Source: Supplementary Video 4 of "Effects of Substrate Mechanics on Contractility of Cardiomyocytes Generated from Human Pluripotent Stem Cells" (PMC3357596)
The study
The authors place neonatal rat cardiomyocytes and cardiomyocytes made from human pluripotent stem cells on polyacrylamide gels of different stiffness (4.4–99.7 kPa), and use traction force microscopy to measure their contraction.

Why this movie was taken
Most measurements were on single cells; here H9 human embryonic stem cell-derived cardiomyocytes were incompletely dissociated, leaving clumps of about 2–20 cells, to compare clumps with single cells. Single panel: transmitted light (grey) shows the cells; green is 0.72 µm fluorescent beads in the gel surface layer beneath them, which act as position markers for gel deformation and are not a cell label. Confocal, 20x objective, 37°C, about 24 h after seeding. The stated standard capture is 3.75 frames per second for 5 s, which fits the 19 frames. The gel stiffness and scale bar length for this movie are not given.

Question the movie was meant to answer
Do the cells of a clump and the beads beneath them move, and how does movement in different parts of the clump compare in timing and direction?

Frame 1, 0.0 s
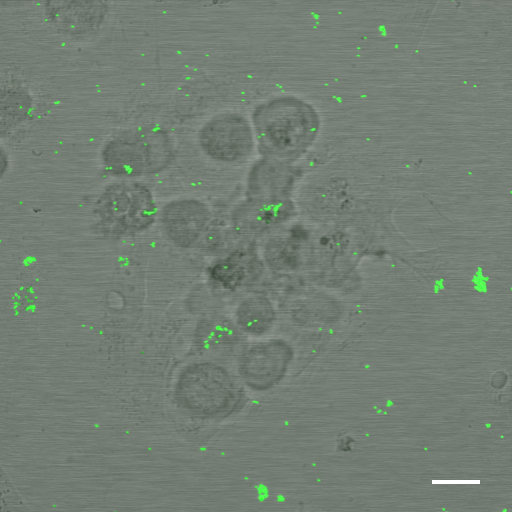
These human stem cell-derived cardiomyocytes sit as an incompletely dissociated clump on an elastic gel. In cardiomyocytes generally, an action potential lets calcium in, the sarcoplasmic reticulum releases more, and myosin pulls on actin in the sarcomeres until calcium is pumped away again. Adhesions pass that force to the gel, so beads in its surface should shift inward with a beat and spring back as the cells relax. Where gap junctions join neighbours, the action potential can spread within milliseconds, far faster than this frame rate resolves; poorly joined cells could beat out of step or be dragged passively. The movie therefore asks whether different parts of the clump move together, and which way.

About 24 h after seeding, the clump is only partly spread. Rounded cells at its upper and lower ends still stand tall, while flatter cells in the middle overlap so closely that their borders are hard to trace. On one flank a cell extends a thin process over the gel, probably an adhesive anchor through which it could pull. No sarcomeres are resolved, and transmitted light cannot tell cardiomyocytes from other derivatives in the clump. One frame cannot show whether the cells are relaxed or contracting, so these bead positions are only a provisional reference.

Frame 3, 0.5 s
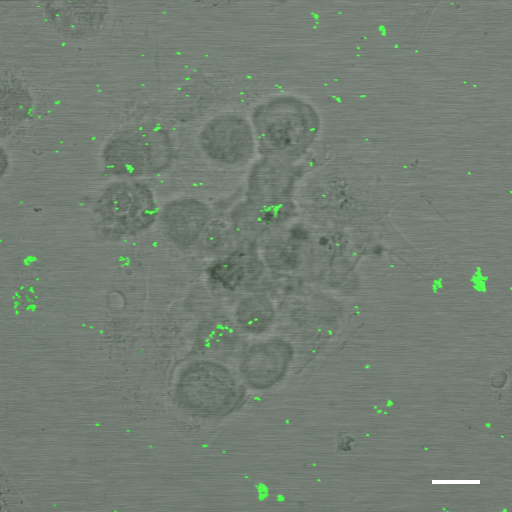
The clump contracts as a unit and pulls the gel inward. Between 0.0 and 0.3 s neither cells nor beads visibly move, so the opening frame now serves as a relaxed or near-relaxed reference. By 0.5 s beads beside both flanks have shifted toward the clump, those below it have moved up by a few hundredths of a cell width, and those above have moved slightly down. Beads under the middle move about half as far as those below and partly toward one another, so the pulls converge there and squeeze the gel, while strain fades toward the most distant beads.

The tall cells at the two ends also shift inward. Beads at the tip of the thin process move toward the clump roughly twice as far as beads nearer its base or just beyond the tip, which supports a real anchor at the tip. Opposite sides engage within about 0.27 s, as expected if a shared action potential triggers calcium release and crossbridge cycling. Passive dragging of some cells remains possible. The weaker movement above could reflect uneven force or adhesion, or simply an earlier moment of the beat if those rows are scanned first.

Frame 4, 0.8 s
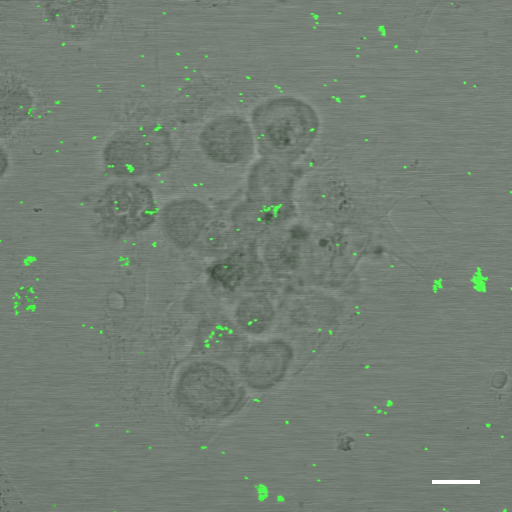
The clump is split between pull and release: its lower side already relaxes while its upper side is still gaining tension. Beads below move back down, losing about half their displacement, and the tall lower cells sink with them. Beads beside the lower flanks, including those near the thin process, edge outward by less. Underneath, calcium is probably being pumped back into the sarcoplasmic reticulum and out of the cells, so crossbridges detach and the elastic gel recoils.

On the upper side the beads move further inward: those above the clump roughly double their displacement, those on both upper flanks gain by a quarter or more, and a rounded upper cell descends further. The upper cells could activate later, but if each frame is scanned from top to bottom, the upper rows show an earlier moment of the same beat. Single cells filmed in the same way in this study show a similar stagger from the upper to the lower rows, which favours scan timing. Central beads keep most of their displacement, between the two extremes.

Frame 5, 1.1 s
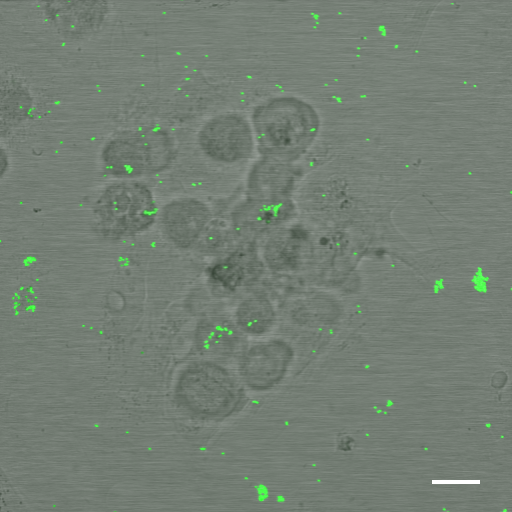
Relaxation now spreads through the whole clump, and the gel recoils on every side. Beads beside both flanks move outward by a small fraction of a cell width, including those near the tip of the thin process, while those below return to their resting positions. Beads above finally shift up and sideways but still hold roughly half of their displacement, and a rounded cell at the upper end moves up with them. The paired cells on the upper flank move outward together without a measurable change in width, so they may be carried by the gel or by their neighbours rather than visibly lengthening.

The upper side therefore releases after the lower side as recorded. The remaining displacement falls steadily from the top of the clump to the bottom, as row-by-row scanning of one shared relaxation would give, so a slower force decay above need not be invoked, though a small one is not excluded. Beads under the middle also drift back almost to rest as the squeeze is released. Probably most calcium has been cleared and few crossbridges remain, leaving stored elastic strain to re-lengthen the cells.

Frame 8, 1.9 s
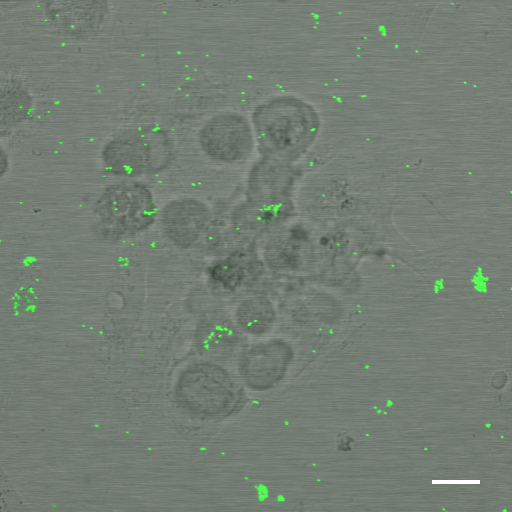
The clump finishes relaxing and then rests between beats. The last recoil falls almost wholly on the upper side and upper flank, away from the thin process, where beads move outward or up by as much as about a thirtieth of a cell width and a rounded upper cell rises slightly. Most of this is over by 1.3 s. Beads below the clump and near the process hardly move after 1.1 s, and no new inward pull appears by 1.9 s.

The late settling above is real movement, but it is what remains of the same relaxation if the upper rows are recorded earlier in each frame. Elastic strain is probably almost spent, with calcium low enough that troponin and tropomyosin keep most crossbridges off actin. The quiet cannot show membrane voltage, though spontaneously active cells would probably be depolarising slowly toward the next beat. Since contraction began between 0.3 and 0.5 s, this beat interval exceeds about 1.3 s, or fewer than roughly 45 beats per minute.

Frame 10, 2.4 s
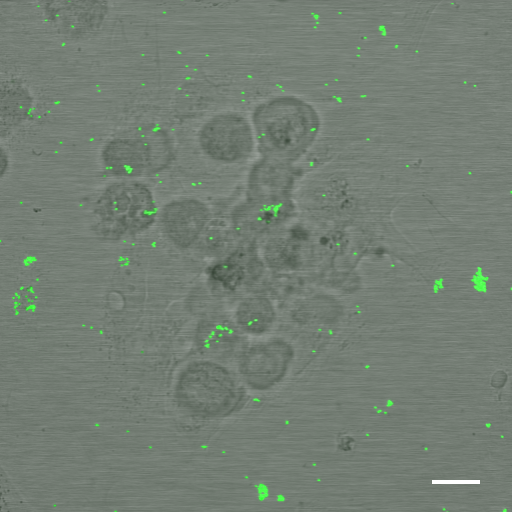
The clump begins its second beat, so its activity is repetitive. It is still at rest at 2.1 s, but by 2.4 s the beads below it have moved up toward the cells by a few hundredths of a cell width, and the tall lower cell rises slightly with them. Beads beside the lower flanks, including those near the thin process, edge inward less. Probably a new action potential has raised calcium and re-engaged crossbridges, pulling through much the same adhesions as before.

Beads above the clump and the tall upper cell have not visibly moved, whereas both sides were engaged at 0.5 s. The pull fades smoothly from the lowest beads, through weak movement at mid-clump, to none at the top. The upper cells could be activated later, but this gradient is what one beat starting partway through a top-to-bottom scan would look like, with the upper rows recorded before it began.

Onset to onset takes about 1.6–2.1 s, or roughly 28–38 beats per minute.

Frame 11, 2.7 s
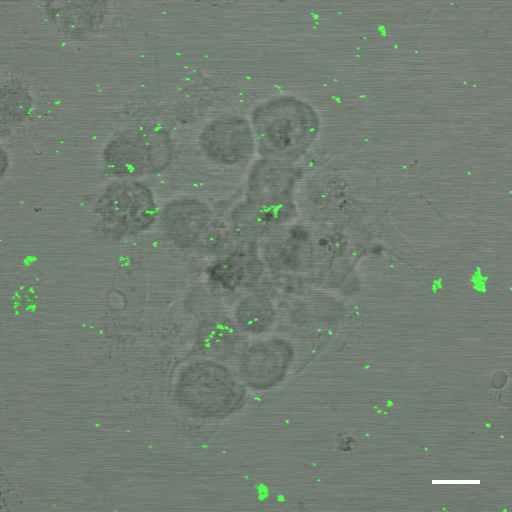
The second contraction now involves the whole clump, as its upper part joins the pull already under way below. Beads beside both upper flanks shift inward by up to about a twentieth of a cell width, those above move slightly down, and a rounded upper cell descends with them. The paired cells on the upper flank move inward together without measurably narrowing. The dark body at the base of the thin process moves about twice as far as the beads near its tip. Beads under the middle converge from above and below, so the gel there is squeezed. Most beads below still gain a little displacement, while the lowest rows level off, so the lower side is near its peak.

The size of the upper pull argues against generally weak force or adhesion there. If scanning runs continuously from top to bottom, these upper rows follow almost directly after the lower rows of the 2.4 s frame, so a nearly simultaneous beat explains the apparent delay. Shared electrical activation is therefore likely, with crossbridges shortening against gel that resists elastically; passive dragging of some cells remains possible.

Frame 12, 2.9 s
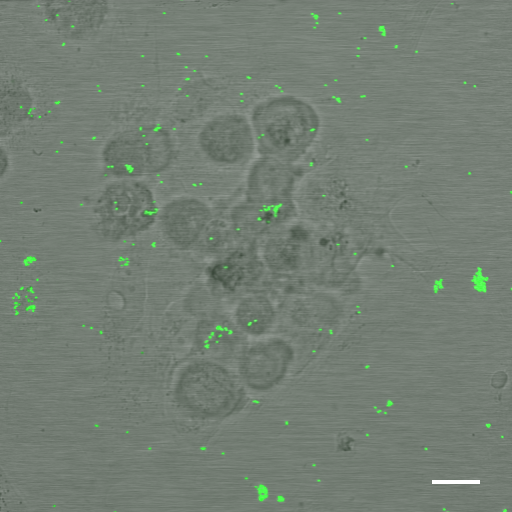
The clump begins relaxing from its second beat, and the gel recoils below it and on both flanks. Beads just under the lower cells move back down by about a twentieth of a cell width, while those beside the flanks edge outward. The dark body at the base of the thin process swings outward about twice as far as the beads near its tip. The process is therefore probably re-lengthening or re-orienting between a mobile cell body and a better-anchored end. Beads under the middle give up more than half of their displacement as the squeeze there eases.

Calcium is probably being removed and crossbridges are detaching, letting stored elastic strain restore the cells. Release is graded as recorded: almost complete below, about a third complete on the upper flanks, and barely begun directly above. Scanning from top to bottom would give this order in a single shared relaxation, with the uppermost rows caught just past their peak.

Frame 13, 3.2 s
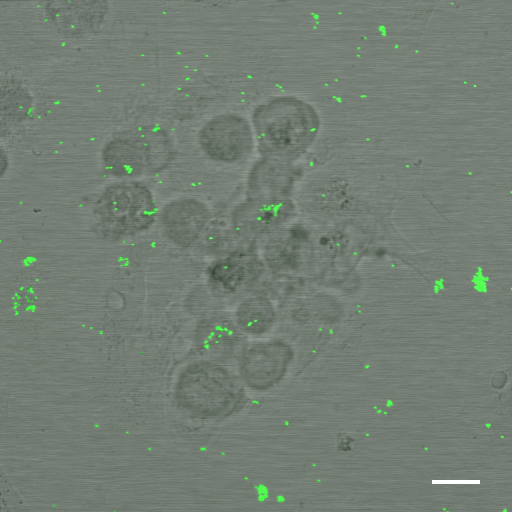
The clump is completing its second relaxation, with the remaining recoil now almost all on the upper side. Beads beside both upper flanks move outward by up to about a thirtieth of a cell width, and those above edge up or sideways. The paired cells on the upper flank shift outward as a block, keeping their width. Beads below barely move, and the dark body and the beads at the tip of the thin process make only small final returns, so those regions had largely released by 2.9 s.

This repeats the late upper settling of the first beat. A consistent lag could mean slower calcium removal or force decay in the upper cells, but single cells filmed in the same way in this study show the same top-to-bottom stagger, so scan timing is the better explanation for most of it. Probably few crossbridges remain attached, and the last elastic strain is re-lengthening the cells. Visible movement again lasts roughly 0.8 s, leaving a long rest.

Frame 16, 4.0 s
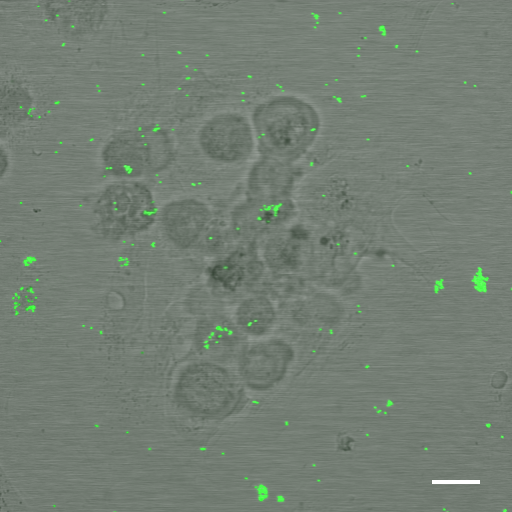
The clump rests between its second and third beats. From 3.2 to 4.0 s the beads below and beside it, the dark body and the tip of the thin process keep nearly the same positions. Beads on the upper side give up the last part of their displacement, under a sixtieth of a cell width, and are still by 3.5 s. No part of the clump twitches on its own, which fits cells activated together rather than independent pacemakers, though silent cells could simply be passive.

Calcium is probably low, with the sarcoplasmic reticulum refilled and most crossbridges held off actin, while any pacemaking cells drift toward threshold. Steady beads mean steady force, not zero force: without an image of the gel after cell removal, resting tension cannot be measured.

The second beat began between 2.1 and 2.4 s, so this interval already exceeds about 1.6 s, compatible with the first interval of 1.6–2.1 s. If the rhythm is regular, another beat is due by about 4.5 s.

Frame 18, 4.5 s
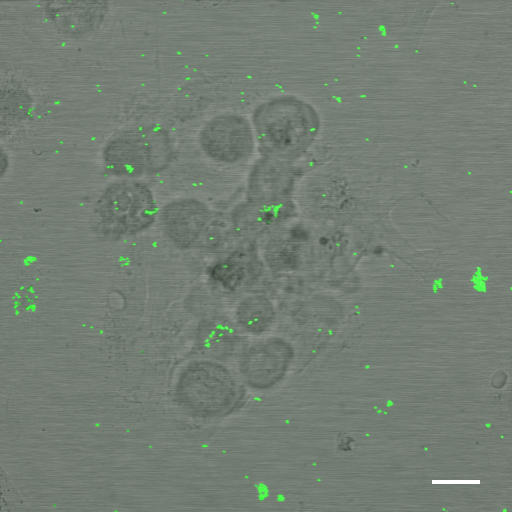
The clump fires its third beat, on time: cells and beads are still at rest at 4.3 s, then the gel is pulled inward by 4.5 s. Beads below move up by up to about a twentieth of a cell width, and the tall lower cell rises slightly. The paired cells on the upper flank and their nearby beads shift inward, and the dark body again moves farther than the beads near the process tip. Beads just above barely move.

Both ends of the clump's flanks are engaged in one frame, as in the first beat, but not equally: beads below are near the full displacement of earlier beats, while upper beads have reached only about a third to a half of theirs. The upper side thus trails as recorded in every beat, by an amount that top-to-bottom scanning would produce. This fits a shared action potential triggering calcium release, though a short true delay remains possible and some cells may be dragged.

The latest interval is about 1.9–2.4 s. Averaged over both, the period is roughly 1.9–2.1 s, or 28–32 beats per minute, consistent with steady pacemaking.

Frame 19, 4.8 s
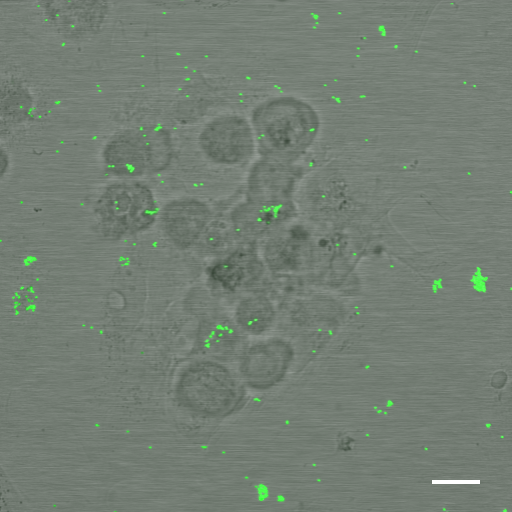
The third beat is turning from pull to release: the lower side already recoils while the upper side still gains tension. Beads below the clump move back down by about a fiftieth of a cell width. Meanwhile beads on both upper flanks shift inward by up to about a thirtieth, those above edge down or sideways, and the dark body at the base of the thin process moves slightly further in.

This closely resembles the first beat at 0.8 s, when the upper side had not yet released. If rows are scanned from top to bottom, 4.5 s caught the upper cells mid-rise and 4.8 s catches them near peak, so one shared beat explains most or all of the difference. Beads on opposite flanks at the same level keep step. Calcium is probably already falling and crossbridges are detaching below.

Across three beats the clump pulls mainly inward, squeezing the gel beneath its middle, with one common rhythm. That fits electrical coupling but does not prove that every cell contracts.

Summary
This clump of human stem cell-derived cardiomyocytes works as a small pump pulling against an elastic gel. In cardiomyocytes generally, an action potential raises calcium, myosin shortens the sarcomeres, and adhesions carry the force outward; none of these steps is imaged here. After resting from 0.0 to 0.3 s, the clump drew the gel inward by 0.5 s. At 0.8 s the lower side was releasing while the upper side, as recorded, was still gaining tension, and the whole clump had largely relaxed by 1.3 s. It beat again from 2.4 s, with the upper part joining by 2.7 s, and relaxed between 2.9 and 3.2 s. A third beat appeared at 4.5 s, and by 4.8 s the lower side was already recoiling while the upper side was still gaining tension.

The two intervals are both about 2.0 s, or 30 beats per minute. Allowing for row-by-row scanning, each beat takes roughly 0.3 s to peak and lasts about 0.8 s. Beads were nearly back at their starting positions between beats, so the gel behaved elastically and the adhesions did not visibly slip. Upper-side bead displacements at 2.7 and 4.8 s nearly match, so force output was repeatable.

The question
Largely answered. The cells and the beads beneath and beside them clearly move, in three beats (0.5–0.8, 2.4–2.7 and 4.5–4.8 s) separated by rest. Direction is mostly inward: lower beads move up by as much as about a fifteenth of a cell width, flank beads move toward the clump, and beads directly above move down by less. Beads under the middle move about half to two-thirds as far as those at the flanks and partly toward one another, so the gel there is squeezed rather than still. The pull is not perfectly radial, since beads by the paired upper-flank cells move inward but also slightly upward.

All regions share one rhythm. The upper side trails the lower by about one frame in every beat, at both onset and release, and the delay grows steadily from bottom to top. Single cells filmed in the same way in this study show a similar stagger, so top-to-bottom scanning accounts for most or all of it; any true delay along the clump is probably below about 0.1 s. Opposite flanks at the same level agree within about 0.03 s. This fits electrical coupling, although mechanical communication between cardiac cell aggregates has also been proposed (PMC8313529). Which cells actively contract is not resolved.

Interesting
The dark body at the base of the thin process swings about twice as far as the beads near its tip, and partly sideways (0.0 versus 2.7 s). Gel displacement is largest at the tip, about half as great both nearer the base and beyond it. The process could be a compliant tether with a firm distal adhesion. I am confident of the motion, and moderately so of the adhesion. Imaging labelled paxillin and cutting the process by laser would test it.

Neighbouring rounded cells at the upper end differ: one descends during beats about three times as far as the larger one beside it (2.7, 4.8 s). The paired rounded cells on the upper flank move inward as a block without measurably narrowing. Such cells may be non-myocytes, weakly attached, or carried by their neighbours and the gel; confidence is low to moderate. Calcium imaging followed by troponin staining would separate these.

Separate cells to the upper side of the clump show no obvious beat of their own. Beads beside them shift by only about a hundredth of a cell width, in time with the clump, as passive transmission through the gel would give. They may be non-cardiac or quiescent, or may beat outside this 5 s window; confidence is low. Longer recordings with electrical pacing and calcium imaging would tell.

